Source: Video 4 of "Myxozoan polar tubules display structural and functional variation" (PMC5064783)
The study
Myxozoans are microscopic parasitic relatives of jellyfish. Their spores carry polar capsules, stinging organelles that each hold a coiled, inverted tubule which everts when triggered. The authors compare capsule firing in myxospores of three Myxobolus species, using light-microscope movies and electron microscopy.

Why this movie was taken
It shows the discharge of a capsule of Myxobolus shantungensis, from a cyst in a common carp. Isolated spores were dried, rehydrated, and stained with toluidine blue, which labels the anionic poly-γ-glutamate content of the capsules (blue to purple), so that the content can be followed. Firing was triggered with 0.1 M NaOH. Single-panel colour light microscopy; the paper gives about 12 frames per second on average for its colour clips, but no clock is printed and the playback speed is not stated. A red circle marks the capsule about to discharge. Scale bar 5 µm (from the caption).

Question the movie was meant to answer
What happens to the tubule, the capsule and the dyed content during discharge, and where does the dye go?

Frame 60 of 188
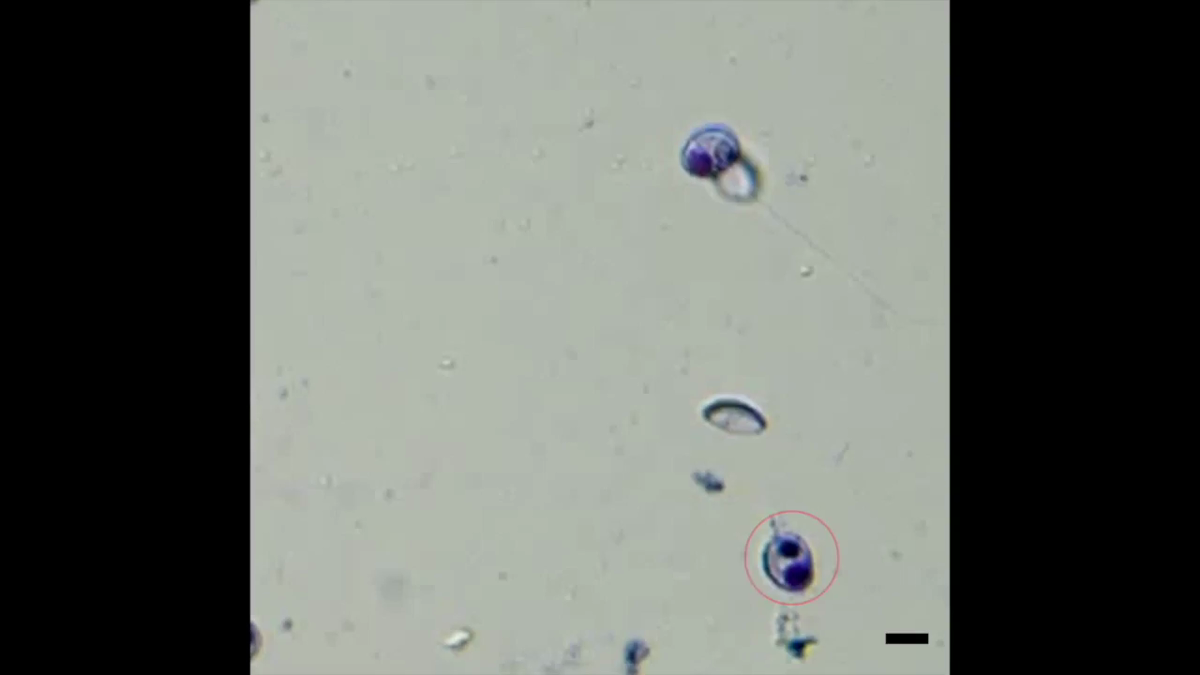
A Myxobolus myxospore packs its infective sporoplasm and two polar capsules inside a shell of two hard valves. Each capsule is a nematocyst-like organelle built by one cell, with a tubule coiled and inverted inside its wall. In free-living cnidarians, poly-γ-glutamate and its cations build a very high osmotic pressure that drives the tubule out (PMC5566210), and myxozoan capsules are thought to use the same principle once the apical plug opens. Myxospores infect invertebrates, usually annelid worms (PMC8684318), where the tubule is thought to anchor the spore; here NaOH replaces the natural trigger. Toluidine blue bound to the polyanion tests whether the matrix stays in the capsule, passes along the tubule or escapes from it.

The circled spore is loaded and has not fired: two compact, intensely stained bodies, most likely its two capsules, still hold their polyanion, and no long tubule leaves it. The short granular wisp at one end is probably adhering material. Another spore appears to have fired already. It holds one stained body beside a paler oval, probably an emptied capsule, and a fine, almost unstained thread is visible for about 25 µm. The thread seems to pass under a pale body that, at over 5 µm, is too large for one of these capsules of about 3 µm and may be an empty shell, like the clear lens-shaped object between the spores. This frame alone cannot say where the fired spore's dye went.

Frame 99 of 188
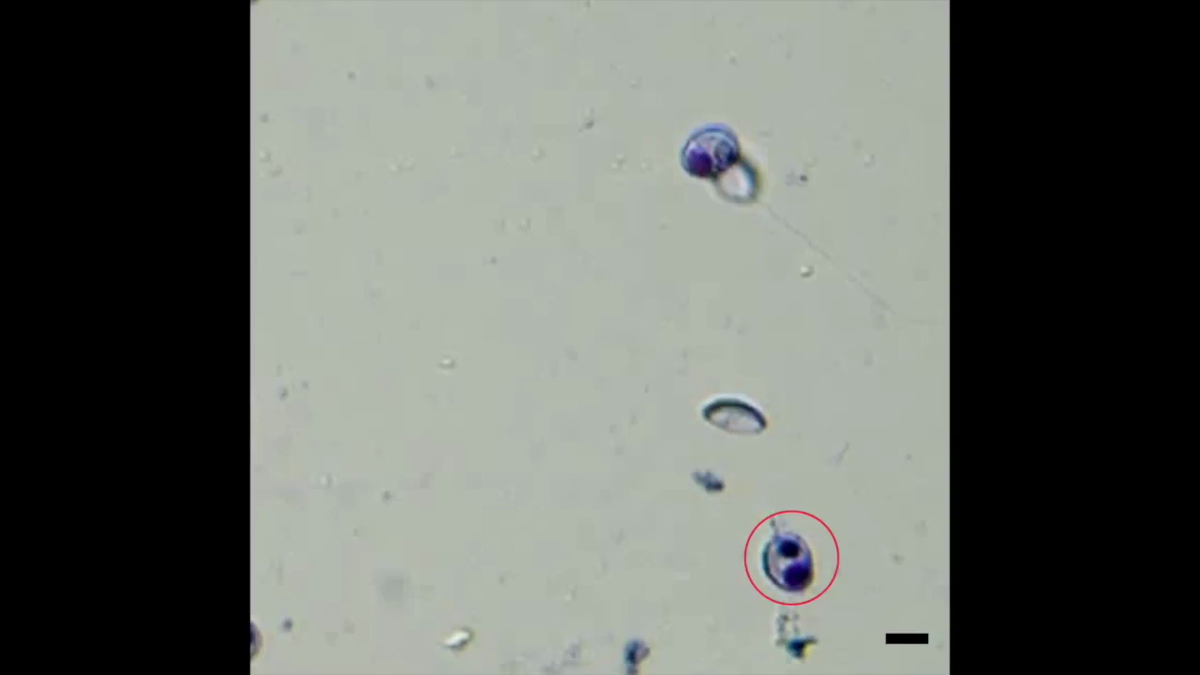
The circled spore stays loaded: both stained capsules keep their size and depth of dye, and no tubule has emerged. That says nothing about how long a capsule resists the alkali, because the picture is frozen for nearly the whole interval while the authors add the ring that points out the capsule. The loose particles and the fired neighbour are equally still for the same reason.

What the frame does give is the loaded reference state: two dark bodies in one spore, so that a later loss from either capsule can be recognised. If the capsule is about to fire, its wall and apical plug are presumably still holding the pressure; nothing here shows whether NaOH has reached or weakened that plug.

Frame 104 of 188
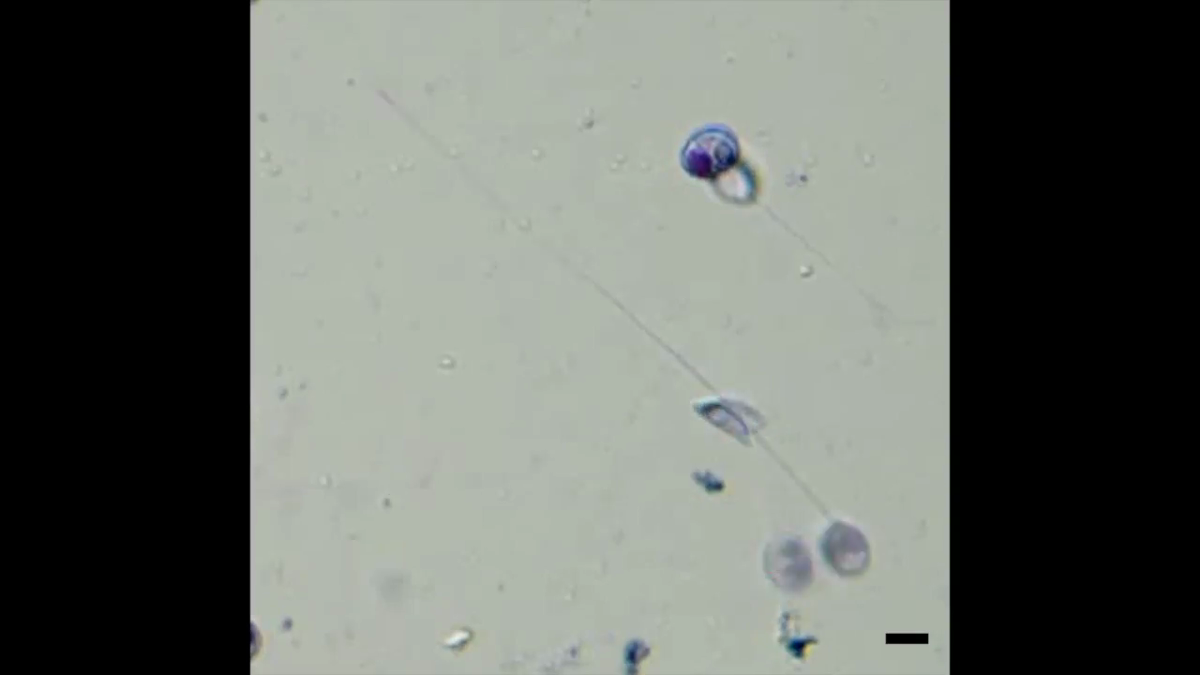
One polar capsule of the circled spore has fired, turning its coiled tubule inside out into an almost straight thread about 70 µm long, roughly ten times the spore's own length. The spore was intact in the previous frame, so nearly all of the extension fits within one or two camera exposures, about 0.1 to 0.2 s if the clip plays in real time at 12 pictures per second. Stored pressure, released once alkali has presumably weakened the plug, would explain such speed; slow growth of the tubule would not.

The advancing tubule, pushing against the fluid and whatever lay in its path, shifted the spore about 7 µm sideways and knocked round the empty-looking shell beside it. The spore and shell each appear twice and faintly because this picture blends before and after, so their paleness does not show that dye has left the capsules. A slight tint at the far tip could be matrix that travelled through the tubule, but it is too faint to decide yet.

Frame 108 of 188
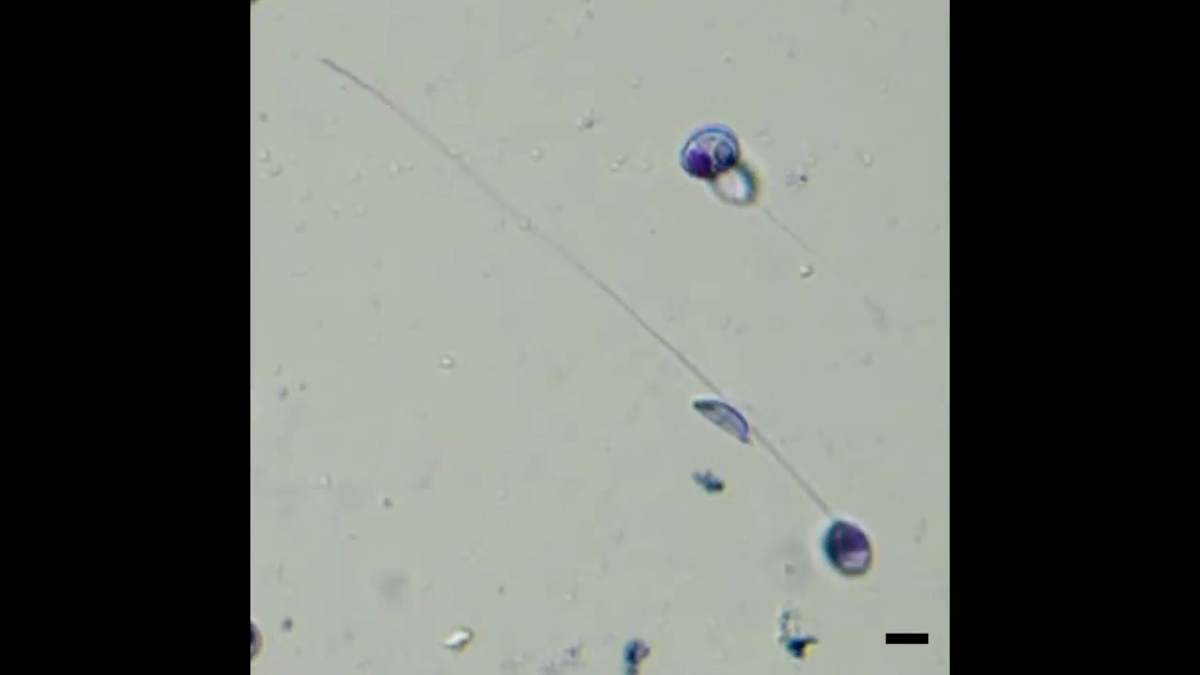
The fired tubule has almost finished everting. Its tip has advanced roughly another 8 µm, to about 80 µm in total, and the last stretch now curves slightly, while the spore and the displaced shell have come to rest. The small gain after the first burst fits a push that fades as capsule pressure is spent and the last inverted tubule passes through, though so few time points cannot measure deceleration.

The spore remains deeply stained apart from a pale area at the end opposite the tubule. Much of that stain is probably the second, unfired capsule, but the two overlap here, so how far the fired one has emptied is unclear. A faint tint persists along the distal tubule, which supports matrix being carried inside it, although stain on the tubule wall could look the same. No dyed cloud has formed at the tip.

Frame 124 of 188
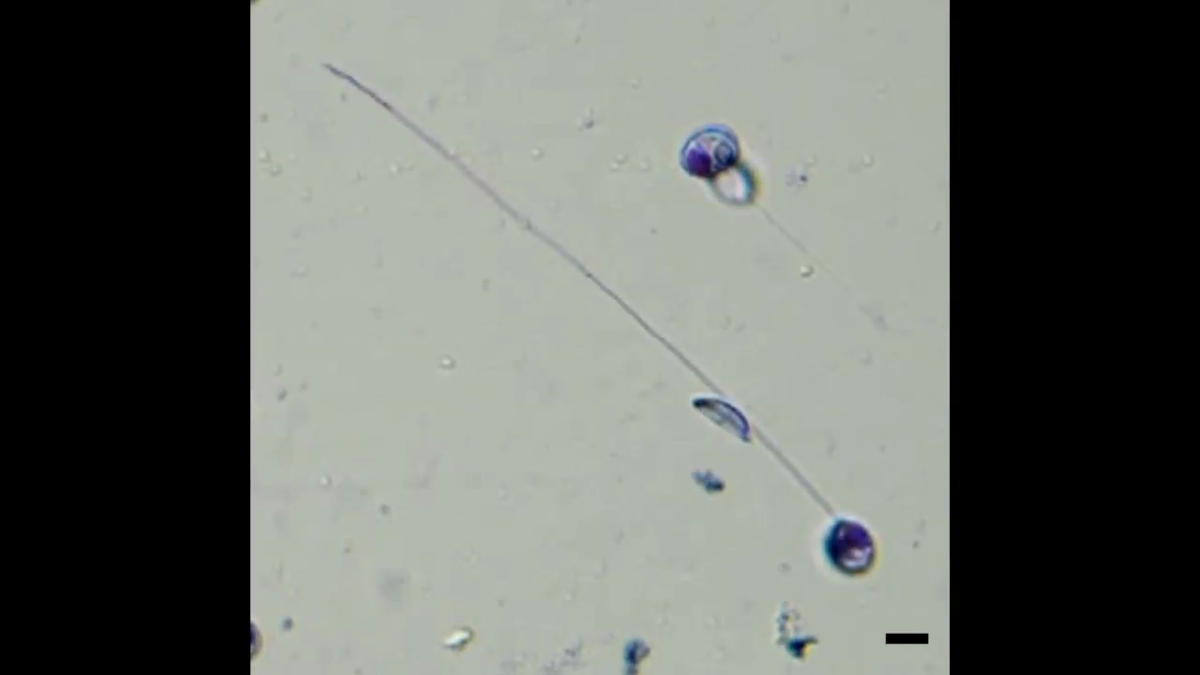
Eversion is over, and stained matrix now seems to be filling the far half of the extended tubule. The thread holds at about 80 µm, its tip slipping back by less than 1 µm, while the distal part roughly doubles its stain. Its apparent width does not change and the already dark middle stretch darkens only slightly. Better focus would redistribute the stain rather than double it, and dye binding to freshly exposed wall should affect the whole thread, so matrix moving toward the closed far end is the better reading, though not proven.

A dark bead has just appeared on the thread about halfway along, where there was none before. It may be matrix clumping in the lumen or beginning to ooze through the wall. No stained plume leaves the tip; myxozoan tubules are known to have sealed tips, and some Myxobolus release their contents through lateral pores instead (PMC8684318).

The spore rolls slowly into a rounder profile. It keeps nearly all its stain, so the capsule has driven out a full tubule without visibly emptying much, although overlap of the two capsules hides small losses.

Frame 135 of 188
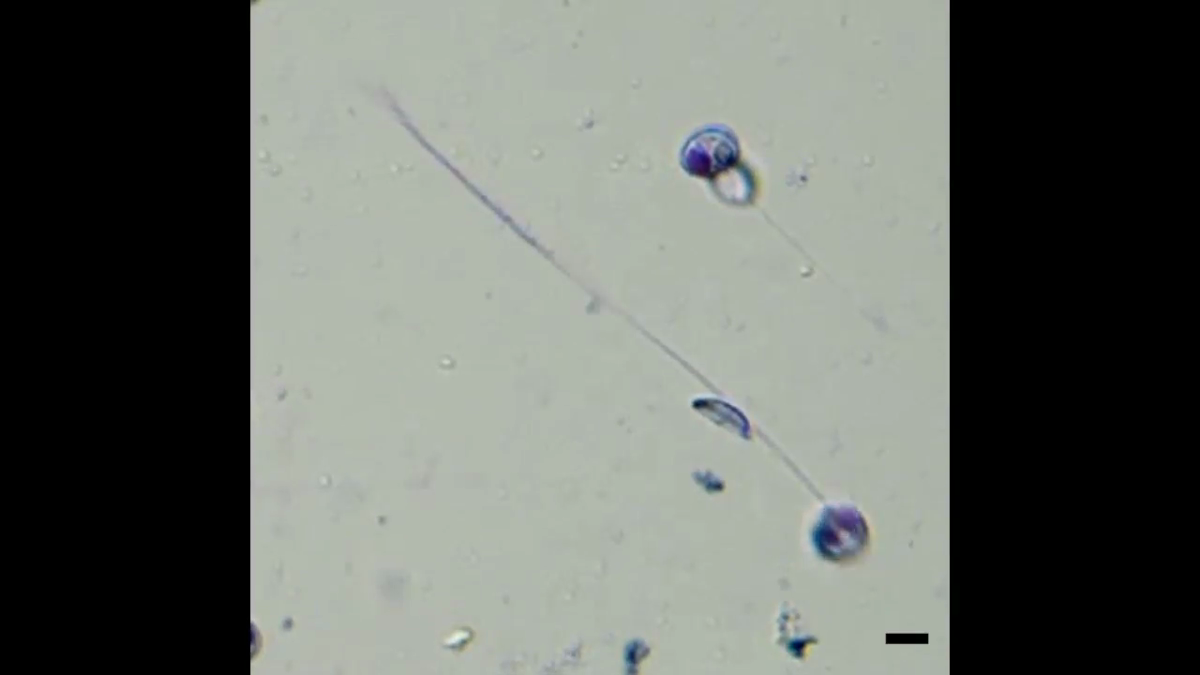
The fired tubule is now shortening, as an elastic wall would after being stretched by capsule pressure. It crept back at first by about 2 µm, then retracted abruptly, and its visible end-to-end length fell from about 80 to just over 70 µm. Tip and spore moved toward each other while the touching shell and neighbouring spore stayed put, so the thread probably pulled the loose spore about 2 µm rather than both drifting in a current. In Hydra, a fast-recoiling elastic protein, cnidoin, is built into both capsule wall and tubule (PMC4321713); whether Myxobolus uses one is unknown. In a host, such recoil could draw an anchored spore closer to the gut lining.

Matrix appears to leave the tubule as the recoil begins. The mid-tubule bead darkened strongly and then bulged sideways into a stained droplet hanging beside the thread, which looks like content escaping through the side wall; a small buckled loop remains possible. Just before the retraction, the distal half had become more deeply stained still, so matrix had kept moving outward. The spore looks paler, but it is smeared and turned, so emptying is not yet secure. No plume leaves the tip.

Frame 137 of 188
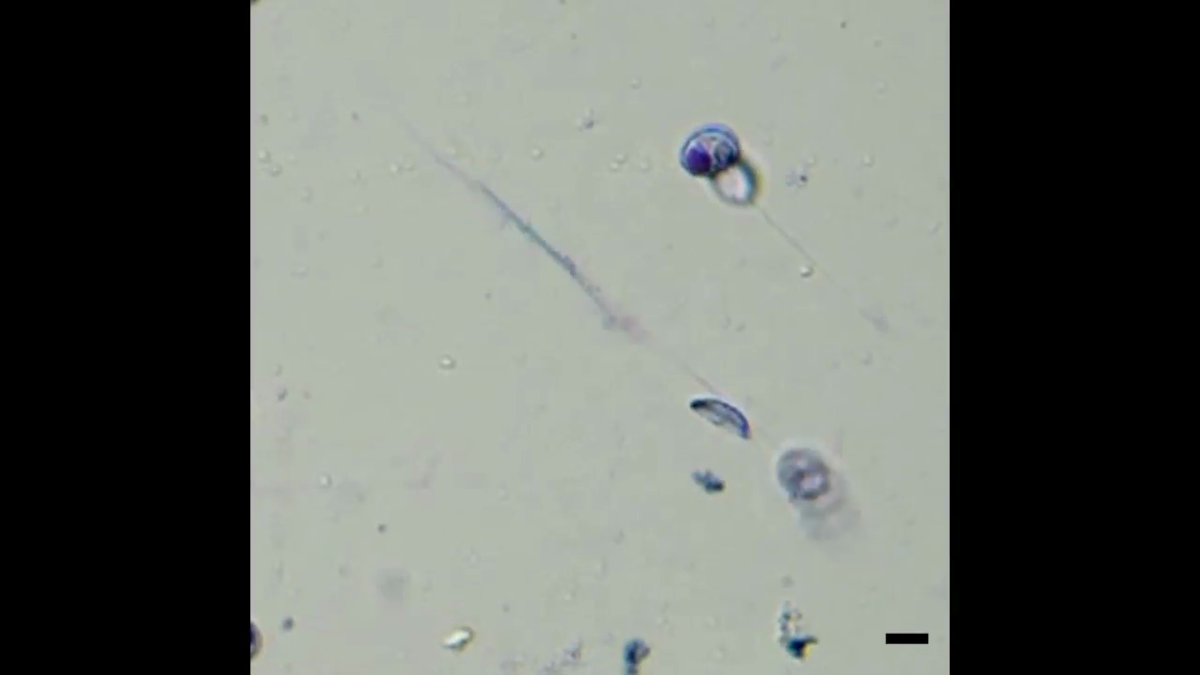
The fired tubule is recoiling strongly along its whole length, and its visible length falls from just over 70 to about 55 µm. The tip retreats about 11 µm while the spore is drawn about 8 µm the other way; the shell and the neighbouring spore stay put. The stained droplet halfway along serves as a rough marker: it moves only about 3 µm, and the stretch between it and the spore loses about 10 µm, so the proximal half contracts as well as the distal half. Opposed movements like these fit contraction of an elastic wall and rule out a shared current, although part of the faint tip may be an image left from the previous moment.

The proximal stretch turns thin and faint, perhaps because it drains or leaves focus, while the distal half becomes thicker and fuzzy-edged, with small stained tufts along its sides. A diffuse stained patch has formed just on the spore side of the droplet. Tufts, droplet and patch together suggest that matrix is being squeezed out through the wall as the tubule contracts, although motion smear contributes to the fuzziness. The spore's multiple pale images come from blended frames, so this frame alone does not show that the capsule has emptied. No dyed jet leaves the tip.

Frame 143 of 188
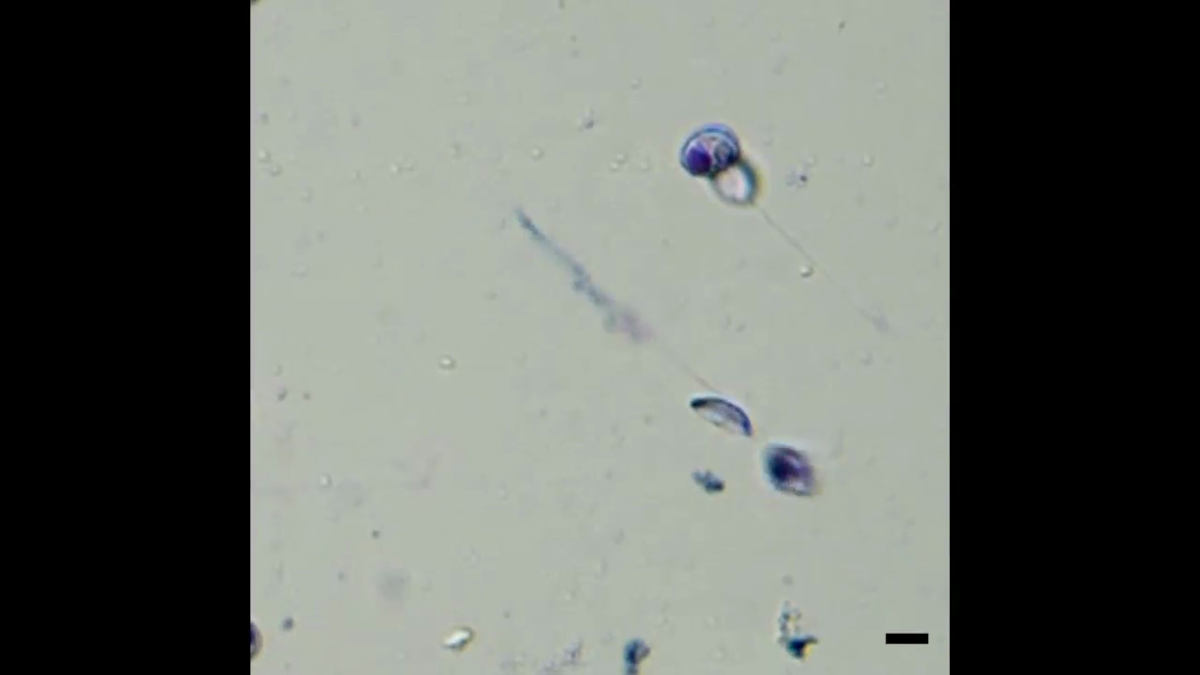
The fired capsule has probably emptied during the recoil. The spore is no longer smeared, yet it holds only about two thirds of the stain it had just before the rapid shortening, and one dark body stands out where two stained masses lay. Rolling and overlap affect this comparison, so the amount is approximate. Contraction of the tubule and loss of dye from the capsule thus fall in the same brief interval; in the related M. klamathellus, the capsule also drains while its tubule contracts rather than during eversion.

The visible length falls from about 55 to about 40 µm, half the maximum, although part of that loss is a blended image of the earlier tip fading out. The spore moves only about 2 µm more, and the thin proximal stretch, which shortened earlier, now changes little. The stained distal segment shortens by about a quarter and becomes lumpy, so it is finishing its contraction later than the proximal half. The lumps look like stained droplets on either side of the thread, though folds could look similar. The stained patch at its spore end has spread slightly, as leaking matrix would. No dyed plume leaves the tip.

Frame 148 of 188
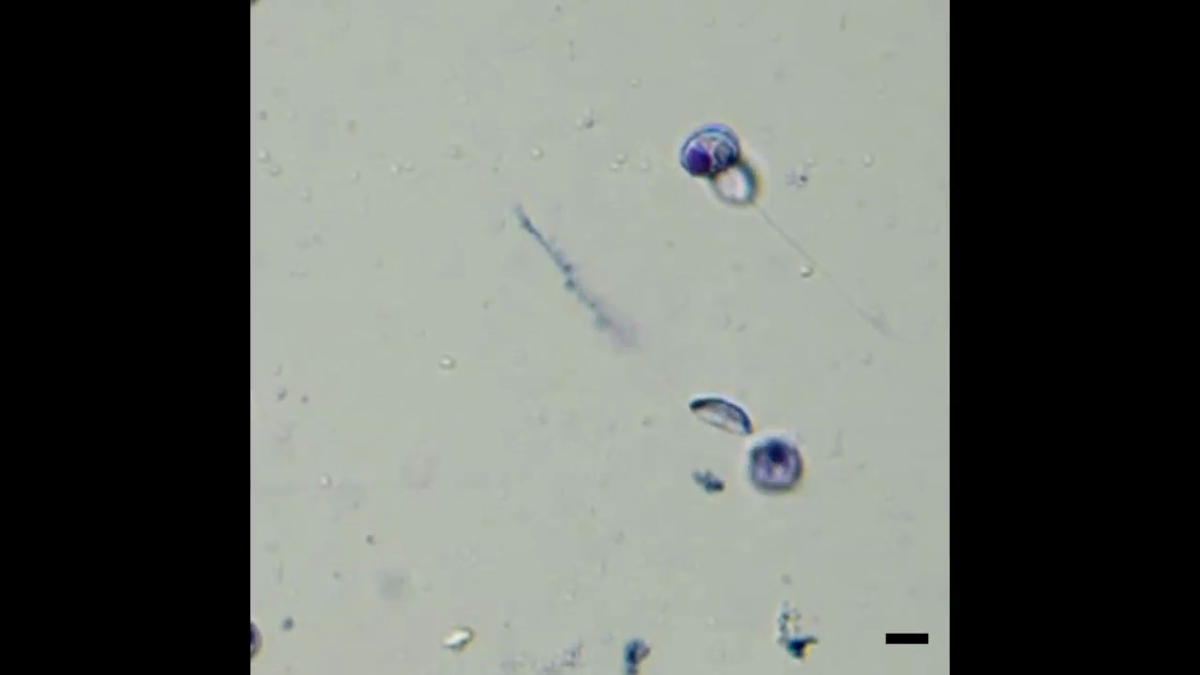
The recoil has nearly stopped. The stained distal segment keeps its length of about 21 µm and its tip stays within half a micrometre, though the segment swings slightly and its dark beads sharpen. The spore moves about 2 µm closer to the shell while rolling, so the gap to the tip closes by only 1 µm or so. A last pull from the thread could cause both movements, but rolling alone might.

The proximal thread fades from view. It has probably slackened and left focus, since a thin, unstained tube has little contrast; breakage cannot be excluded.

The spore has turned from its narrow edge view to a round face, revealing one intensely stained body in a paler purple interior. That fits one loaded capsule beside a largely emptied one, but the fired capsule's outline is not resolved. The purplish patch grows fainter and more diffuse, as leaked matrix thinning out would, although defocus could look the same. Beads along the distal segment may be trapped matrix or crumpled wall; no plume leaves the tip.

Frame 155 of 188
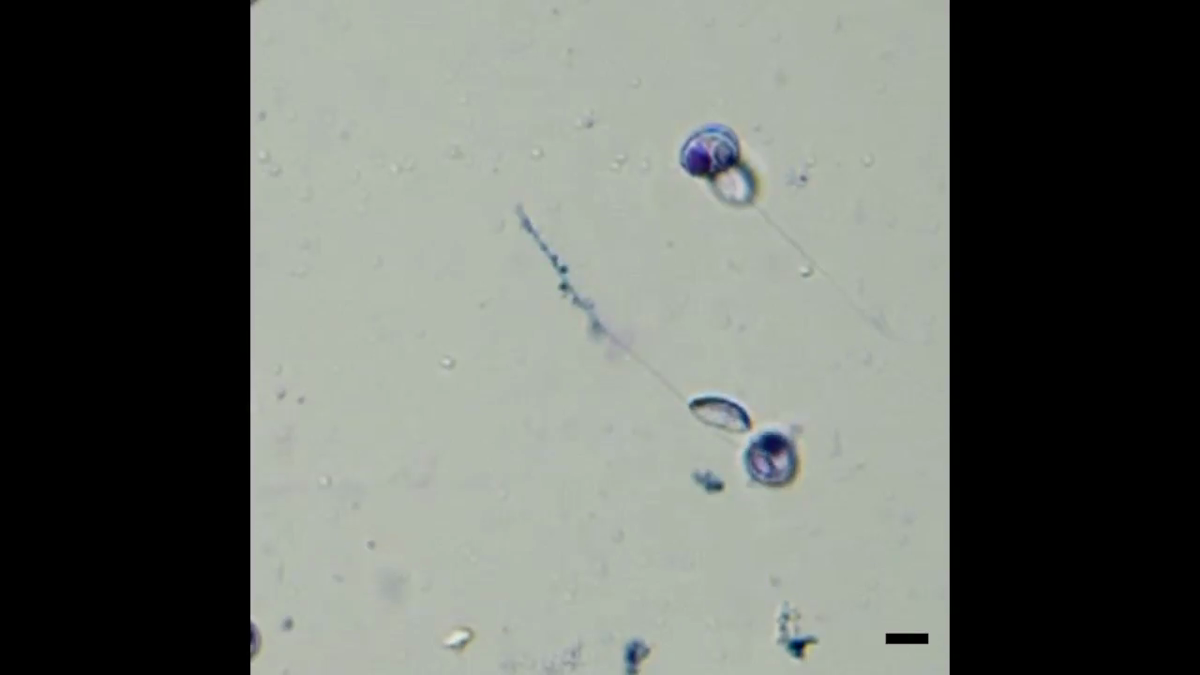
The fired tubule is still continuous and has settled at about half its maximum length, so the recoil is over. Its thin proximal part comes back into view as a straight line running from the beaded distal segment past the shell toward the spore, while the tip stays put and the overall span holds near 40 µm. The thread had therefore only left focus; it had neither broken nor lost its alignment.

Dye now stands out as separate dark beads along the distal half, several of them projecting to one side or the other of the line. The stained patch is wider than the thread that crosses it. Both suggest that matrix lies outside the tubule, most likely exuded through its wall, although better focus sharpens the beads and a small fold could mimic one. The patch fades more than it spreads, as a dilute or viscous polyanion losing dye might.

The spore drifts less than 1 µm and sharpens, showing a pale oval compartment beside the intensely stained body. This is probably the fired capsule, largely emptied, next to its loaded partner.

